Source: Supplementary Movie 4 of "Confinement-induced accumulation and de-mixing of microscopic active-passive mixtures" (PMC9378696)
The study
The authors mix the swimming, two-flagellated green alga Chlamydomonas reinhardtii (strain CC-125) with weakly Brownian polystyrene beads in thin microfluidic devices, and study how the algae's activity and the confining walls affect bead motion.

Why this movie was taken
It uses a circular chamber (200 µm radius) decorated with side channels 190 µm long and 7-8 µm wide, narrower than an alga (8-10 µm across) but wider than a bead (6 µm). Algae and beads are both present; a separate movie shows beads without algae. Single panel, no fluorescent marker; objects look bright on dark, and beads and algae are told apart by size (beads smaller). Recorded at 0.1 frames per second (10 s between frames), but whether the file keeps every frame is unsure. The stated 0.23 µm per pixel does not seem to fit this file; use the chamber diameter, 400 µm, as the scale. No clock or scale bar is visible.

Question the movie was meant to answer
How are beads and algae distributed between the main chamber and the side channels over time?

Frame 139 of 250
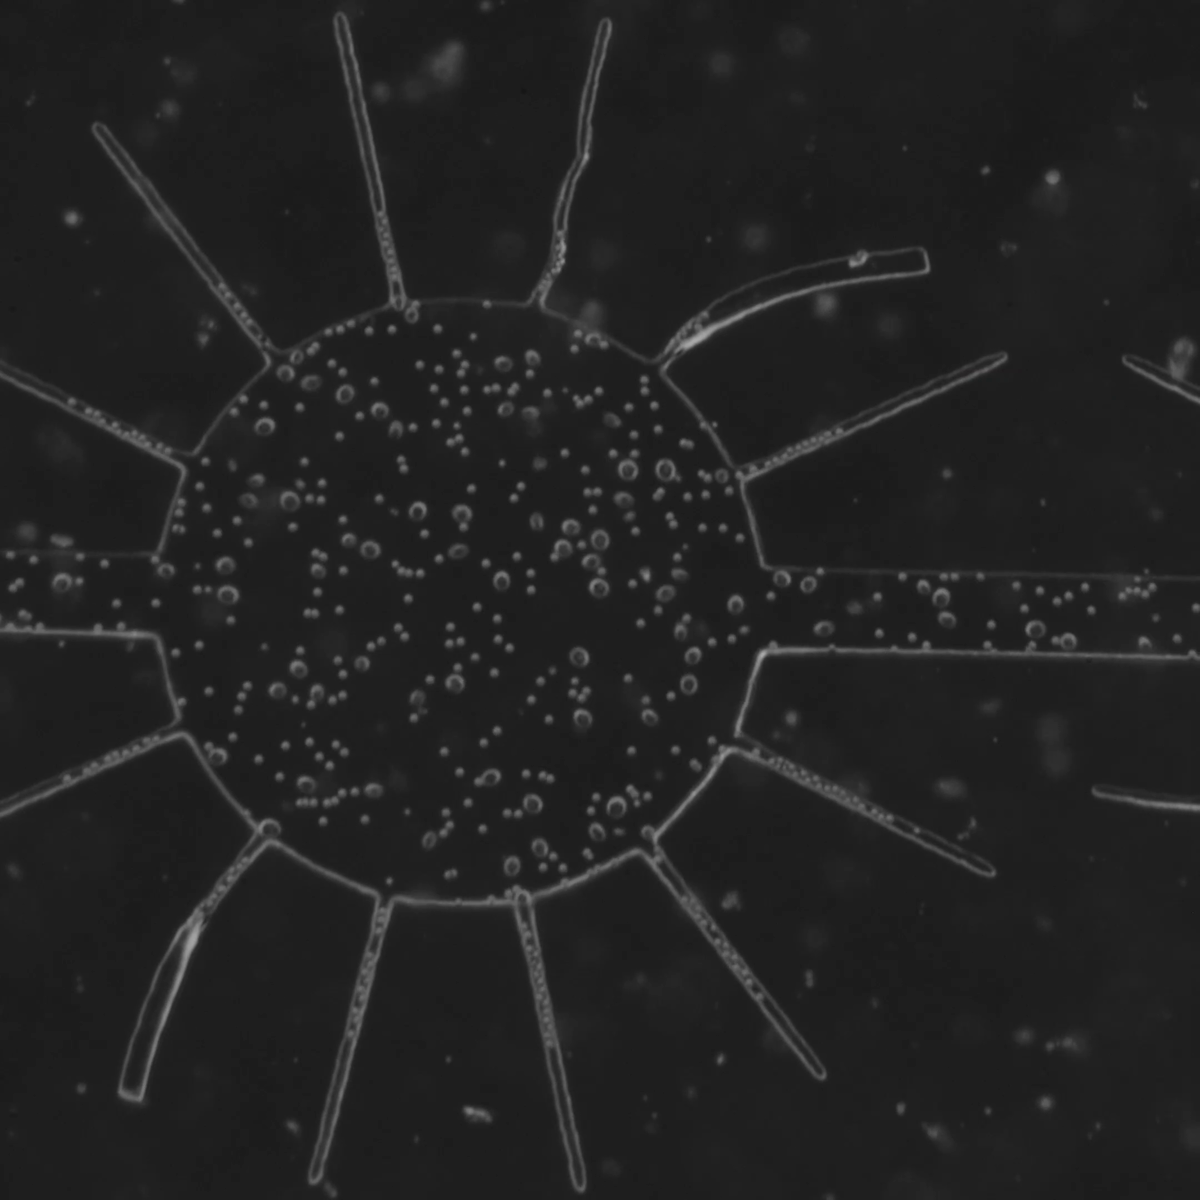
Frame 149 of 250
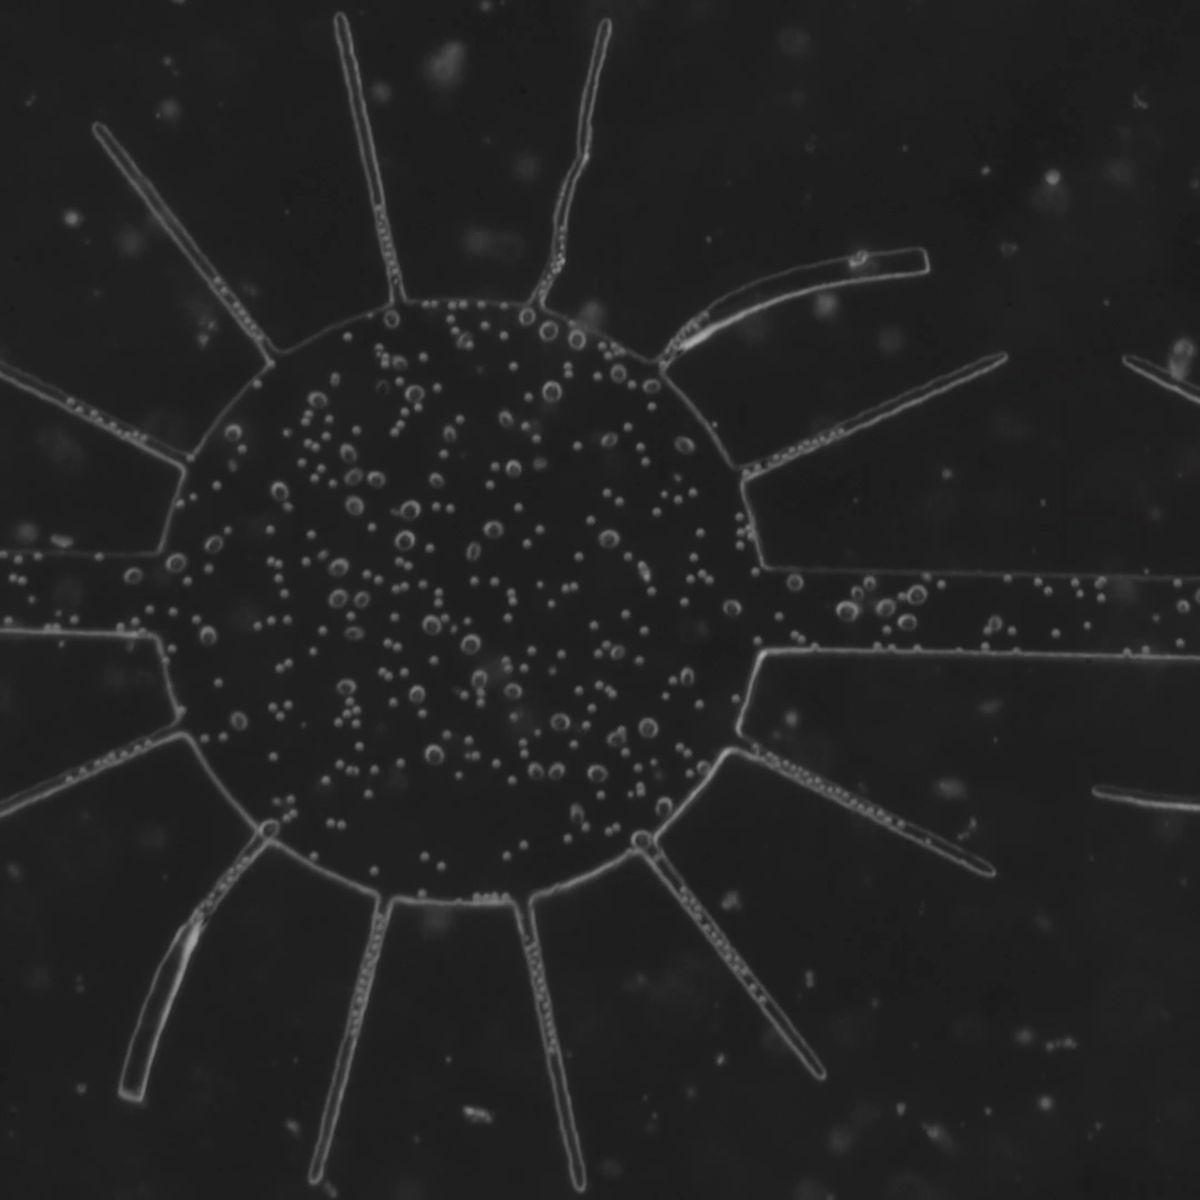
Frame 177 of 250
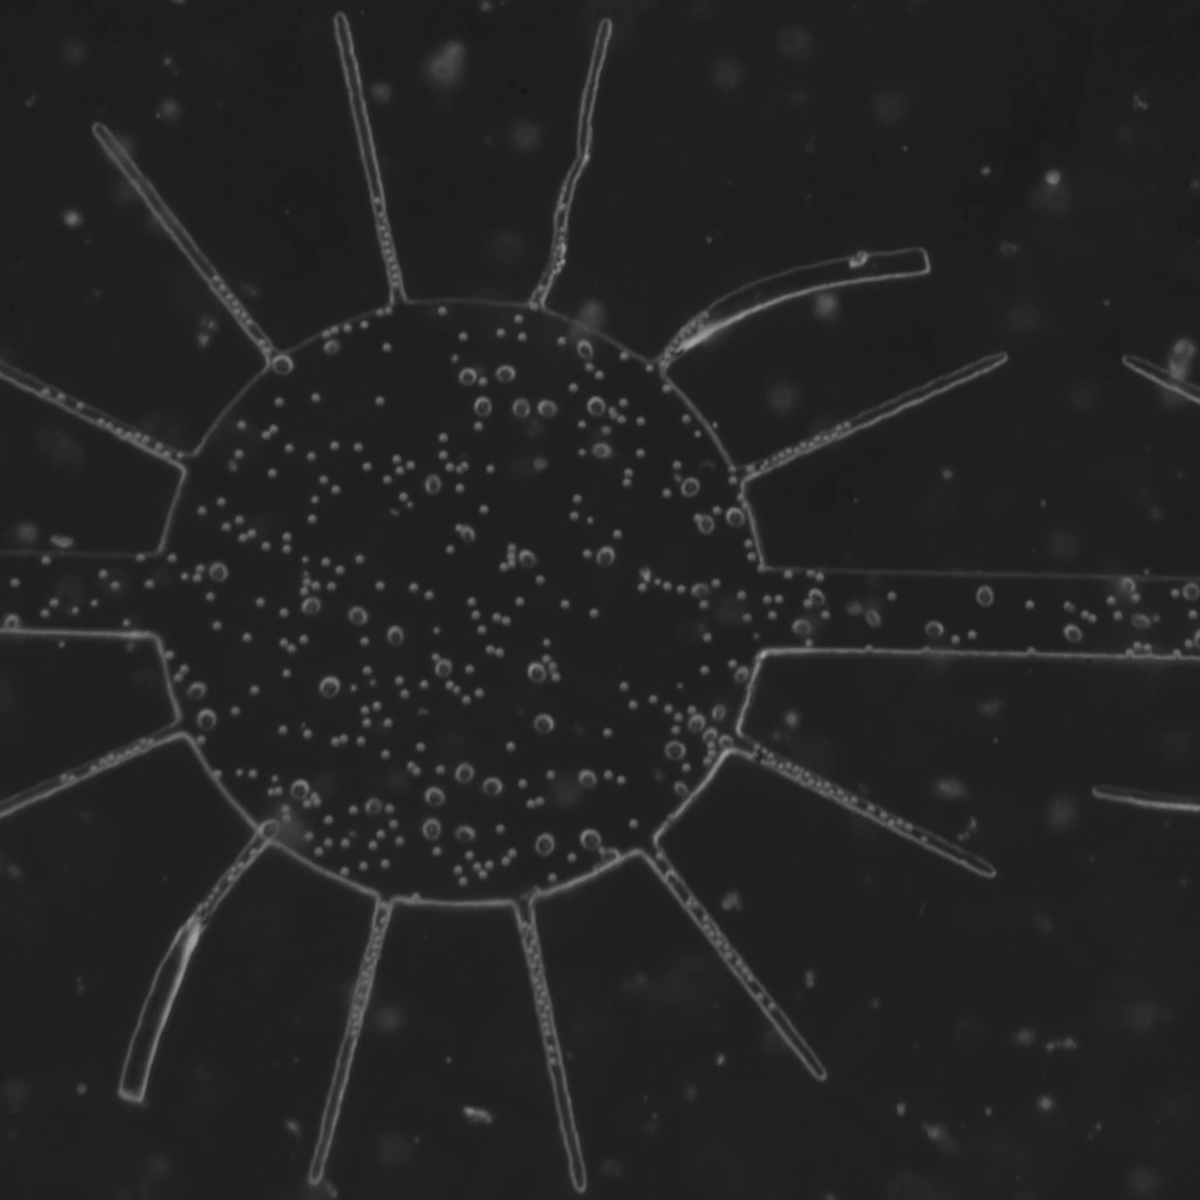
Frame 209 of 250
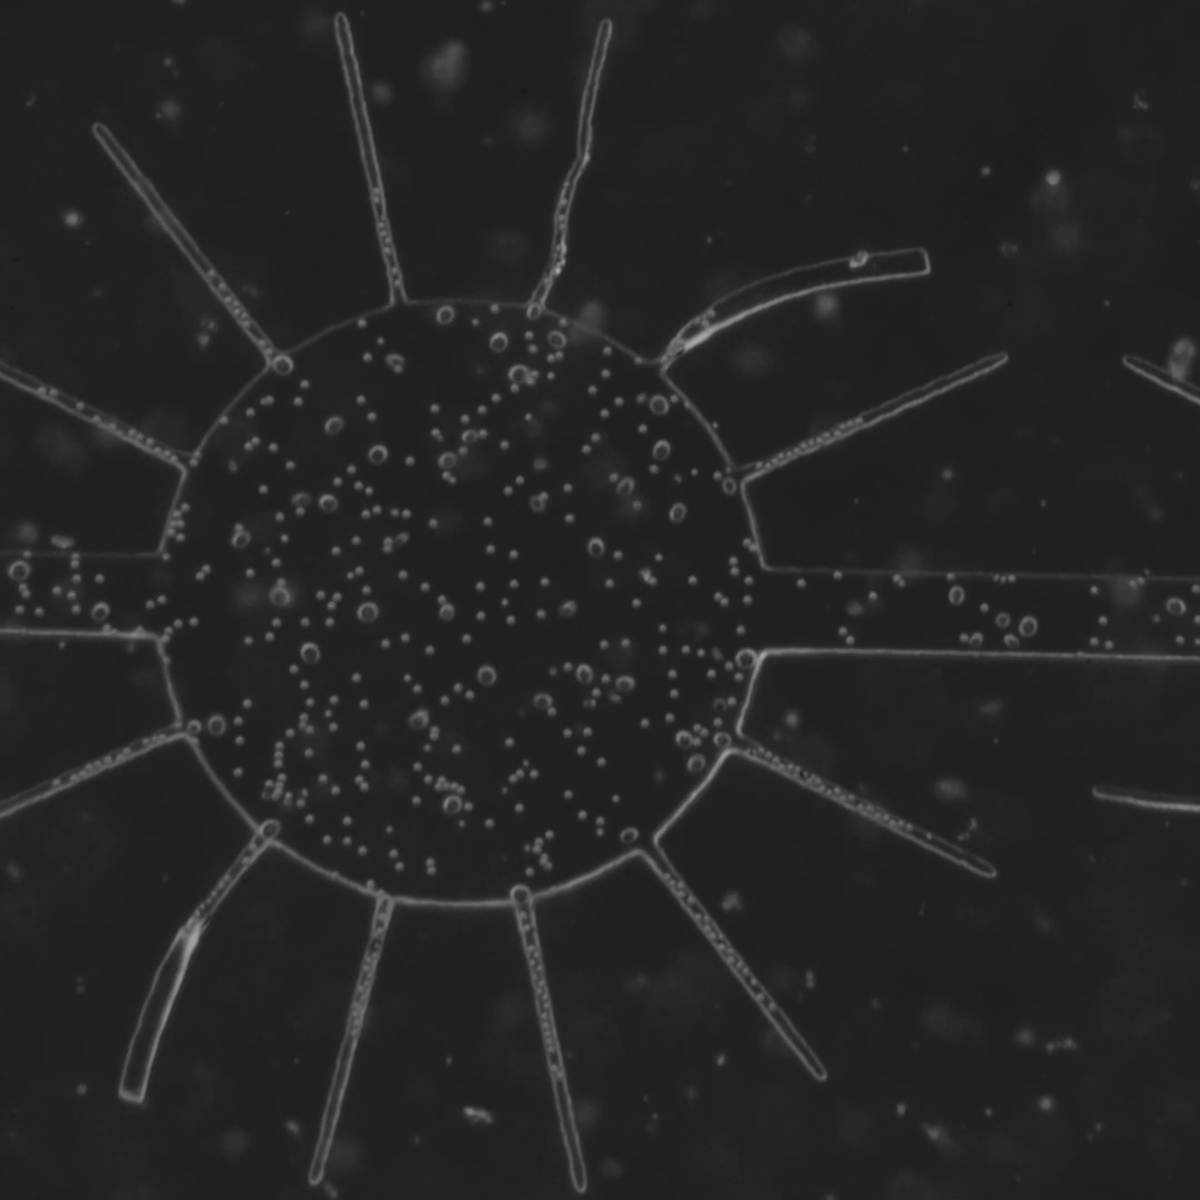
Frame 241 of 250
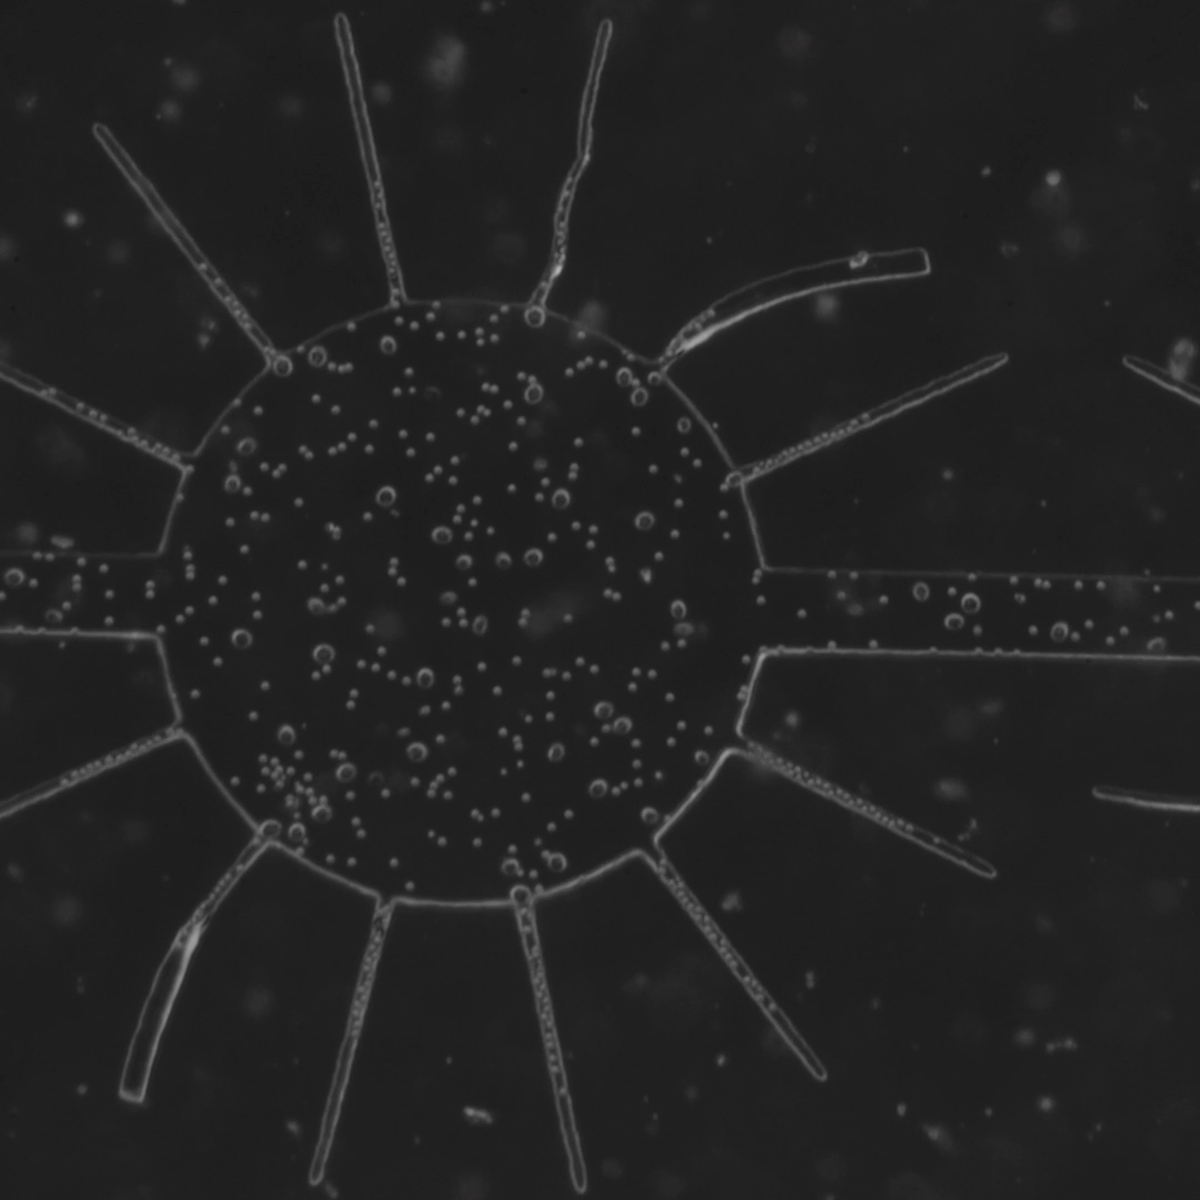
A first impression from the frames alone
One lodged alga appears to gather, lose and regather a bead cluster. Seen: a group of beads gathers within about 50 µm of this cell (clear in frames 129, 171, 185, 200, 214, 228, 241 and 250), loosens in between (136, 149, 221), and re-forms, often a short gap from the cell body. The other lodged cells show no similar recurring cluster. Known: beating flagella on a held cell drive a feeding-type flow. Inference: the cell's flagella face the chamber and draw beads in, while passing swimmers scatter them. A living plug would then both block a channel and act as a local bead trap.

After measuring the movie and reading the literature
A stuck alga keeps beads crowded before it
In front of one wedged alga (1 of 7 wedgings tested), plastic beads crowded strongly from about movie frame 92 to the end, while the cell seen in the same channel mouth just before drew no crowd; whether the alga's beating causes this was not tested.

What cannot be said comes first: flagella and flow are invisible here, and no dead or paralysed wedged cell exists for comparison, so the cause is untested.

In this experiment algae are too wide for the side channels, and now and then one wedges in a mouth; kymographs show this at eight of twelve mouths. The first reader thought one of these, at the lower left, gathers beads.

The crowd is real. In a 30 µm disc ahead of that mouth the mean count goes from 7.1 (frames 1-68) and 5.5 (69-89) to 11.9 (90-250). Discs at 60 angles average 6.0 late in the movie, and the six highest all surround this mouth. The density peak is three to four times the bulk, about 30 µm from the mouth, with a gap before the cell. The group reshuffles from frame to frame, but the excess mostly persists.

Two points need correcting. First, crowding does not begin with lodging. A round cell held the mouth in frames 69-89 without excess. At frame 90 the outline is a smaller tilted oval, another cell or the same one turned, and beads rise within two to four frames. That is a useful comparison within one mouth, though the largest step comes only at 116. Second, it is not wholly unique. Of seven lodgings tested, one is strong, one weaker (D2), two faint and three show no clear peak. D2 is doubtful: its count rose mostly before the cell lodged, and its 1.4-fold excess is within the 1.6-fold patchiness of the bead-only movie.

The leading guess is a held, beating cell acting as a small pump. Confined Chlamydomonas drive vortices as a net force on the fluid, and a stagnation point ahead of swimming cells probably helps bead capture. The gap and the reshuffling fit. But body restlessness did not separate gathering from non-gathering cells, bead direction did not follow tilt, and flow alone does not concentrate tracers. Sticky material is the main rival; pushing by swimmers is next, and algal detections there did rise.

The paper plots total numbers only, and the supplement passages read are silent. Supplementary Figure 2, on circular chambers, was not opened. Nearest opened work is bead entrainment by swimming cells (PMC4992151); what remains new is one wedged cell with a standing crowd.

Frames may be nearer 80 s than 10 s apart (inference from Figure 4). Fast imaging with small tracers, and paralysed cells wedged likewise, would settle the cause.

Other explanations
1. Sticky material (mucilage, debris, strands) holding beads loosely: about 25%. For: chain-like clumps and haze (frames 236-250). Against: the group reshuffles in each frame and stands off from the cell. No direct test available.

2. Swimming algae push beads into this corner (the paper's jump mechanism): about 15%. For: algal detections near LL rise from 0.41 to 0.82 per frame, though tight bead groups can be miscounted as algae. Against: no excess in the same plugged mouth in 69-89, none clear at LR1.

3. Passive patchiness or a slow drift to the lower left: about 7%. For: LL slightly high before lodging (7.1 against 4.8-6.9 at other mouths in frames 1-68); patches reach 1.6 times the mean in Movie 5, with one disc at 20 against a mean of 9.1. Against: LL is about 2.1 times the ring mean, fixed in place while beads reshuffle.

4. Detection or display artefact: about 3%. Clusters are plain by eye; dust spots removed; the detector can miss beads in tight clumps, which works against the finding.

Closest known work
NEAREST OPENED: PMC4992151 (passages): C. reinhardtii entrains micron-sized beads after near head-on encounters, probably helped by a stagnation point in front of the cell. Same: alga, beads, front of cell. Left as new: a wedged, not swimming, cell with a standing crowd of many beads, in one case.

PMC8758135 (opened, passages): tightly confined Chlamydomonas, held back by wall friction, drives force-monopole-like inverted vortices. Same: hindered cell in a thin chamber. Differs: 200 nm tracers, mixing, not accumulation.

PMC5215566 (opened, passages): puller force arrangements in biflagellate haptophytes favour feeding. Differs: other organisms, free swimming, prey captured on a haptonema.

Not opened, abstracts only: PMC12854670 (feeding rates of sessile and motile ciliates) and PMC6189993 (attached Vorticella draws particles in).

Ten searches found no paper on a channel-wedged Chlamydomonas holding a crowd of large beads; the search covers titles and abstracts of open papers only.

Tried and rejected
First bead detector discarded beads in tight groups as false algae; replaced by a stricter ring test. A check gave no output and was rerun. Fixed dust spots, seen as false hot spots in a check, were removed; a bin at the cluster itself flagged as possibly fixed (39 frames) was kept. Body restlessness as a marker of beating failed. Cell tilt against bead direction gave no correlation. Exchange time from channel texture (18 ± 4 frames) was set aside because texture saturates; it does not agree with the count decay (49 ± 10).

